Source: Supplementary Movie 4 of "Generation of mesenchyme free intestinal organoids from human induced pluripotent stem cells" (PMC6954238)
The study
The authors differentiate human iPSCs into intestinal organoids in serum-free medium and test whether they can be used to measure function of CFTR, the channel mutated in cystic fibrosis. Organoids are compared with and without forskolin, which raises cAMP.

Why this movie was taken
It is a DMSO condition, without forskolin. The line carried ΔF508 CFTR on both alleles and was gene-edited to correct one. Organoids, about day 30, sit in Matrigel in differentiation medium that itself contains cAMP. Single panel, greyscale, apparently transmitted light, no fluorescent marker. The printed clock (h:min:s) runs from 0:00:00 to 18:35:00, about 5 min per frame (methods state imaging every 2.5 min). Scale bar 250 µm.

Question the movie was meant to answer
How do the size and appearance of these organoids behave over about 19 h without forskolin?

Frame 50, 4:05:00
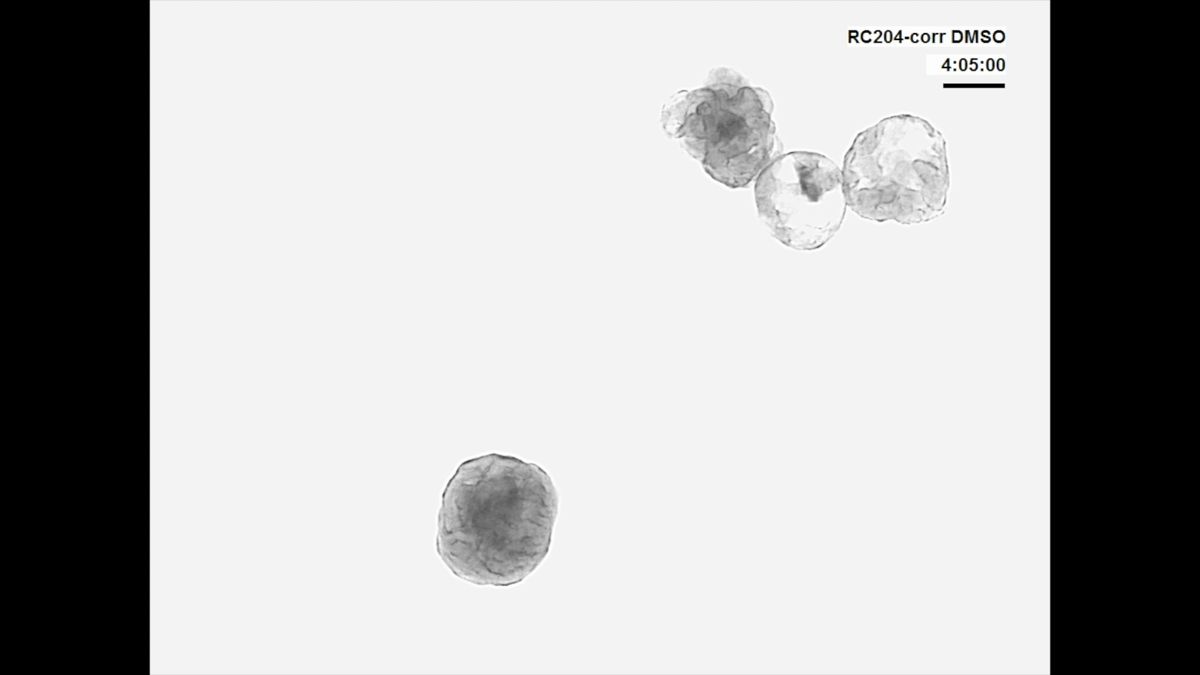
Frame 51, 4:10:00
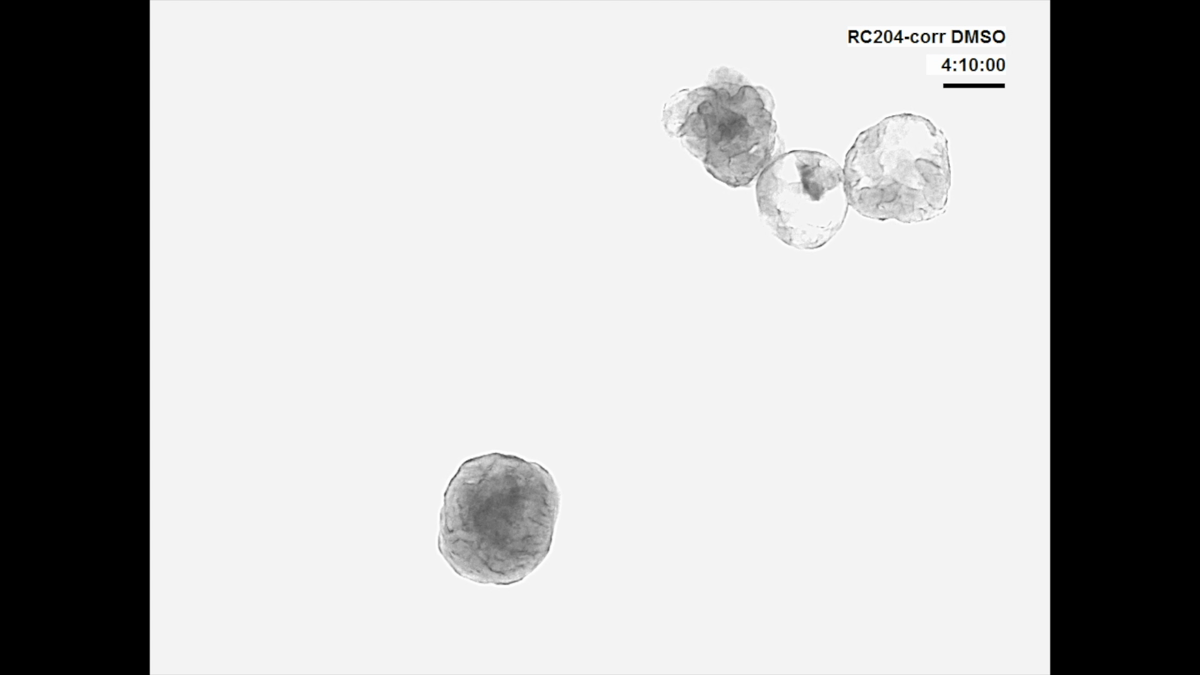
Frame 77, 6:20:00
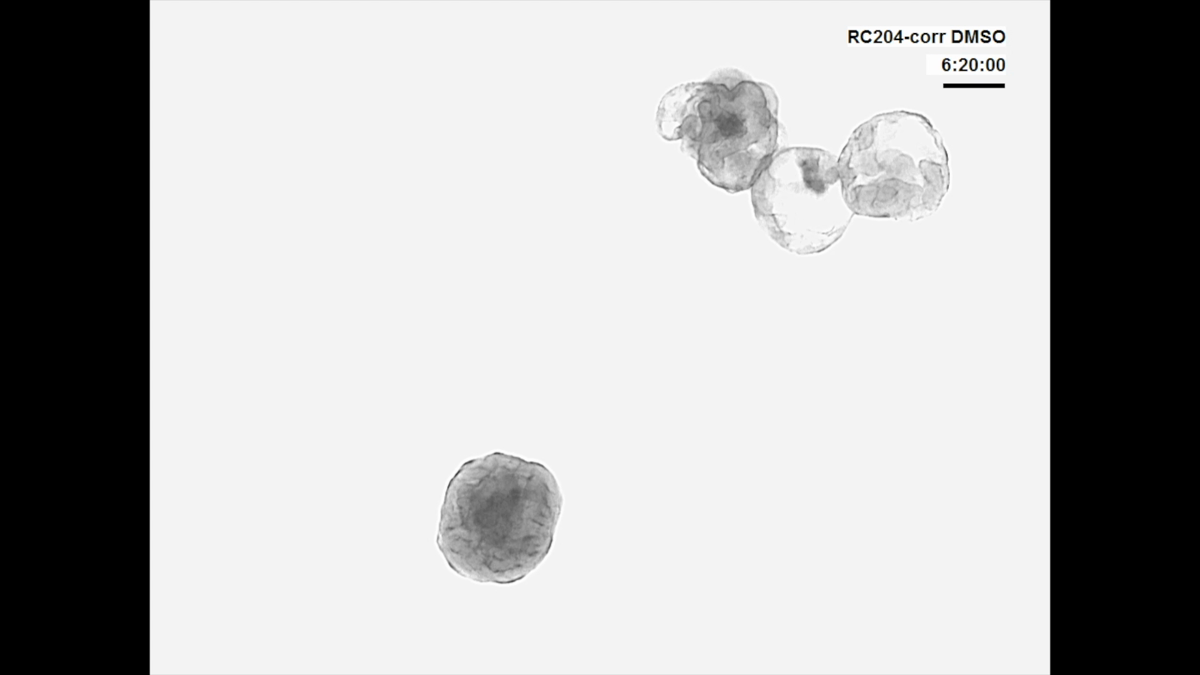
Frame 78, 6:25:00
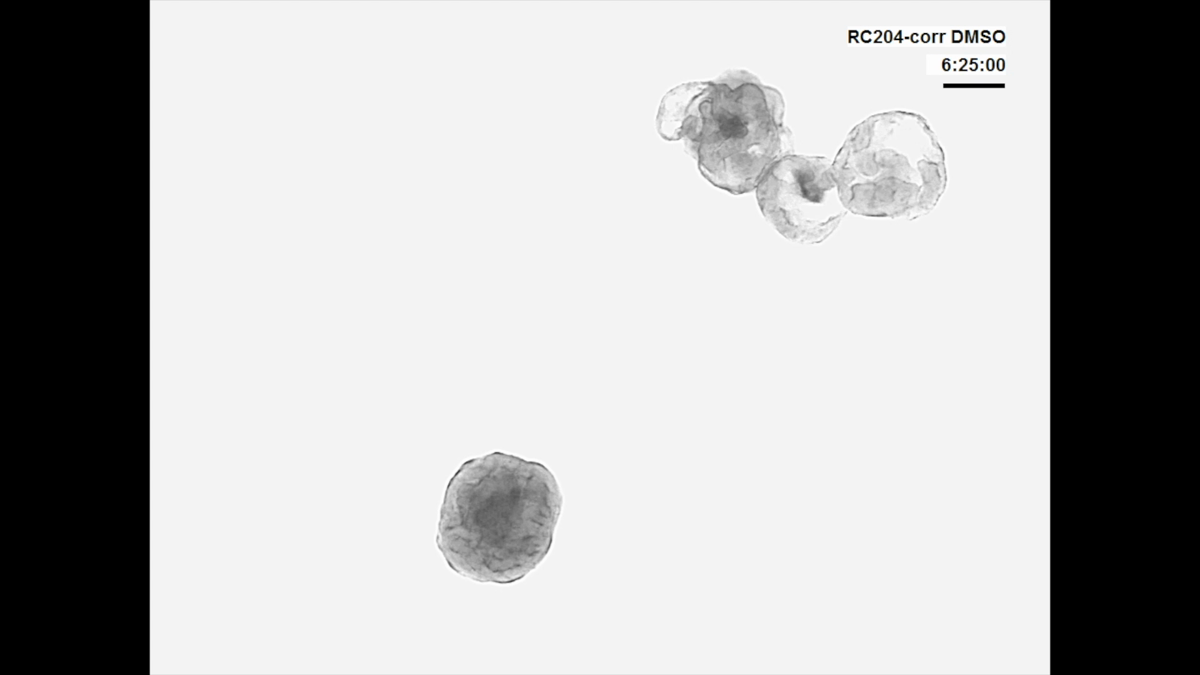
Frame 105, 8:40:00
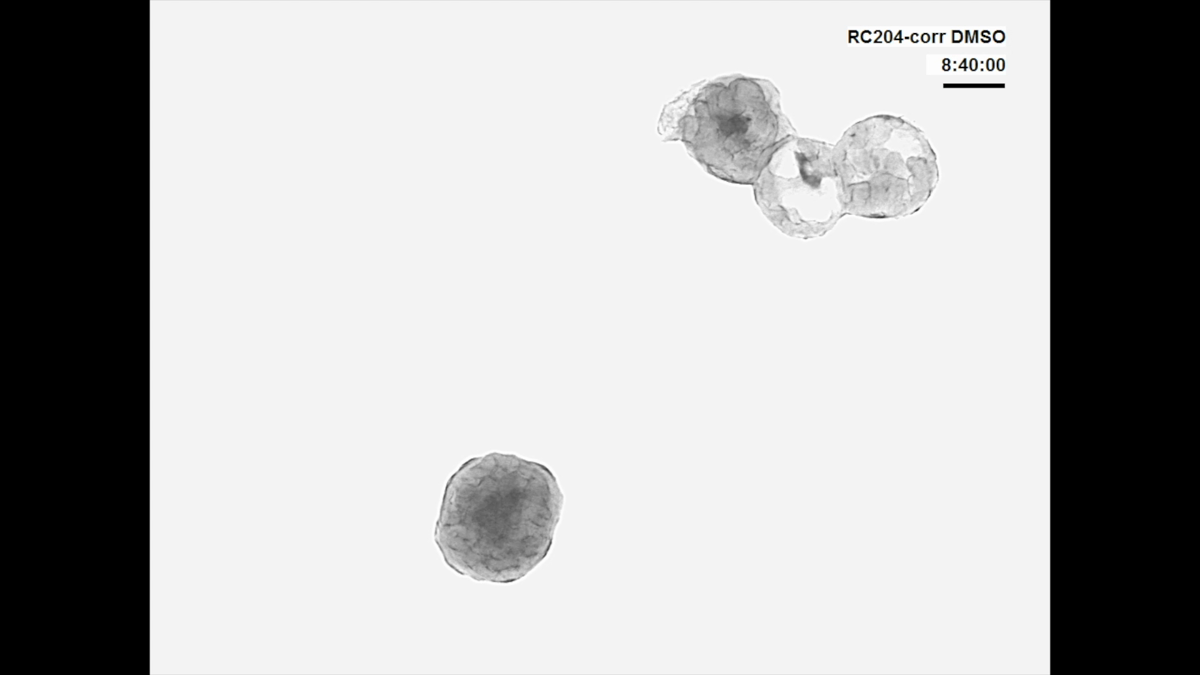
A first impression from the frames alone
Filling, two-step fluid loss, then resealing and refilling. Seen: the epithelium fills smoothly for hours, drops at its free upper edge at 6:15, shrinks by about 15-20% at 6:25, and from about 7:10 reopens its lumen. The dense mass stays about the same size, so the volume change is mostly fluid. Known: pressurised epithelial cysts elsewhere can fill, leak and reseal in cycles. Inference: a junction or small tear opened under tension, with the 6:15 step as a minor first failure, and then closed. If so, final size understates total secretion. No breach or expelled material is visible, and muscle-like or epithelial contraction could also drive the loss.

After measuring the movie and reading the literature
Fluid-filled gut organoid suddenly deflates, then refills
One small fluid-filled human intestinal organoid inflated for hours, lost roughly half its estimated volume within about ten minutes and then partly refilled; a brief leak that closed again is the likeliest cause, but this could not be tested.

The tests that would show a leak (luminal dextran, junction reporter, contraction block, faster imaging) cannot be run here, so the cause is inferred. What is seen is one event in 1 of 4 organoids in this movie. In sampled frames of five other movies the full fast cycle was seen in 0 of 5; these were not measured frame by frame.

The movie shows three touching organoids and one isolated organoid, without forskolin but in cAMP-containing medium. The middle cyst fills for hours; its vertical chord grows from 69 to 111 px by 6:10. At 6:15 its top edge drops 5 px and its dense mass 2 px, and fitted area falls 7%. It regains 3% by 6:20. By 6:30 the area is 45% below peak, or 37-40% if the better-fitted frames at 6:45-6:50 are used. Sphere-equivalent volume falls about 50-59%. The first reader's sequence is right, but the loss is larger than stated. The dense mass is not quite constant, up to 23% larger when shrunken, and the wall looks thicker by eye.

Growth resumes by 6:35-6:45 and area reaches 86% of peak at 8:55. Filling rates before and after are about equal, which suggests continued secretion. A slower second decline follows.

The isolated organoid is quiet at those frames and no frame is duplicated, so drift, focus and splicing are unlikely. Neighbours do not visibly take up the fluid: the right one's outer edge moves inward, although its lower limit briefly moves out 2 px. Flow out of plane is unseen. With an assumed wall permeability, the loss seems too fast for water crossing cells under wall pressure, so a transient open path with elastic recoil is the best reading, at about 60%. Contraction expelling fluid through an opening remains at about 20%. The 6:15 step may be a small leak or a detachment.

Some results do not fit a general leak-and-reseal rule. In MESM3, labelled corrected with forskolin, a small cyst drops and does not refill, while another organoid shrinks slowly and refills. The isolated organoid here shrinks slowly and recovers little.

Fig. 7 and Supplementary Fig. 7 give endpoints and sparse kinetics, and no passage read analyses sudden loss. A reviewer noted shrinking and growing organoids. The nearest paper opened, PMC11999871, treats lumen volume changes in intestinal organoids and cites work titled on inflation-collapse dynamics, which was not opened. This is one measured case of a known kind; any effect on the swelling assay is untested.

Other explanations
1. Epithelial contraction drives fluid out through an opening (about 20%): thicker wall and the right neighbour's inward pull fit this as well as passive recoil. The movie cannot separate the two. Muscle is less likely because the protocol is mesenchyme-free.
2. Fluid moves into a neighbour or out of plane (about 10%): the three later merge in outline. Right neighbour's outer edge moves inward, 949 to 944 px, and the left shifts about 1 px. Against my reading, the right mask's lower limit moved out 2 px at 6:25, then returned. An increase matching the loss should be larger, but depth is unseen.
3. Change of attachment, rotation or shape (about 8% for the main loss; about 40% for the 6:15 step, which moves only the top edge and dense mass). In the main loss, top and bottom walls both move inward, which rotation explains less well.
4. Focus, splice or processing (about 2%): isolated organoid quiet, no duplicated frames.

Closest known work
Nearest opened: PMC11999871 (passages). Same: intestinal organoids whose shape depends on lumen inflation and loss, with a 20-80% lumen volume decrease in normal morphogenesis. Different: no spontaneous loss within minutes followed by refilling appears in the passages read.
Nearest by title, NOT opened: PMC8419000, 'Inflation-collapse dynamics drive patterning and morphogenesis in intestinal organoids' (2021), seen in that paper's reference list. The title names the same kind of behaviour; its mechanism and time course were not checked.
PMC10937908 (opened by word search): CFTR organoid segmentation; one match, on dye leakage; no collapse or rupture.
PMC8664257 (opening only): inflation-deflation cycles in Hydra spheroids. PMC12807866 (opening only): higher permeability lowers lumen pressure in pancreatic organoids.
Left as new: one measured event in a human iPSC-derived, CFTR-corrected organoid.

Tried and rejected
Union-mask area of the cluster rejected: hole-filling fails (25153 px2 at frame 72, 20111 at 73), so side-mask areas are not used as evidence, only the outer limits. Automated area in MESM3 is unreliable (jumps and crop limits), so that movie was read by eye. The other four movies were not measured. Scripts failed at checks. Rejected: 15-20% as the size of the loss, and 7:10 as the start of refilling. Splice and global focus change rejected. My own first figures of 75% for the leak and 45% as the only loss estimate were lowered or widened.

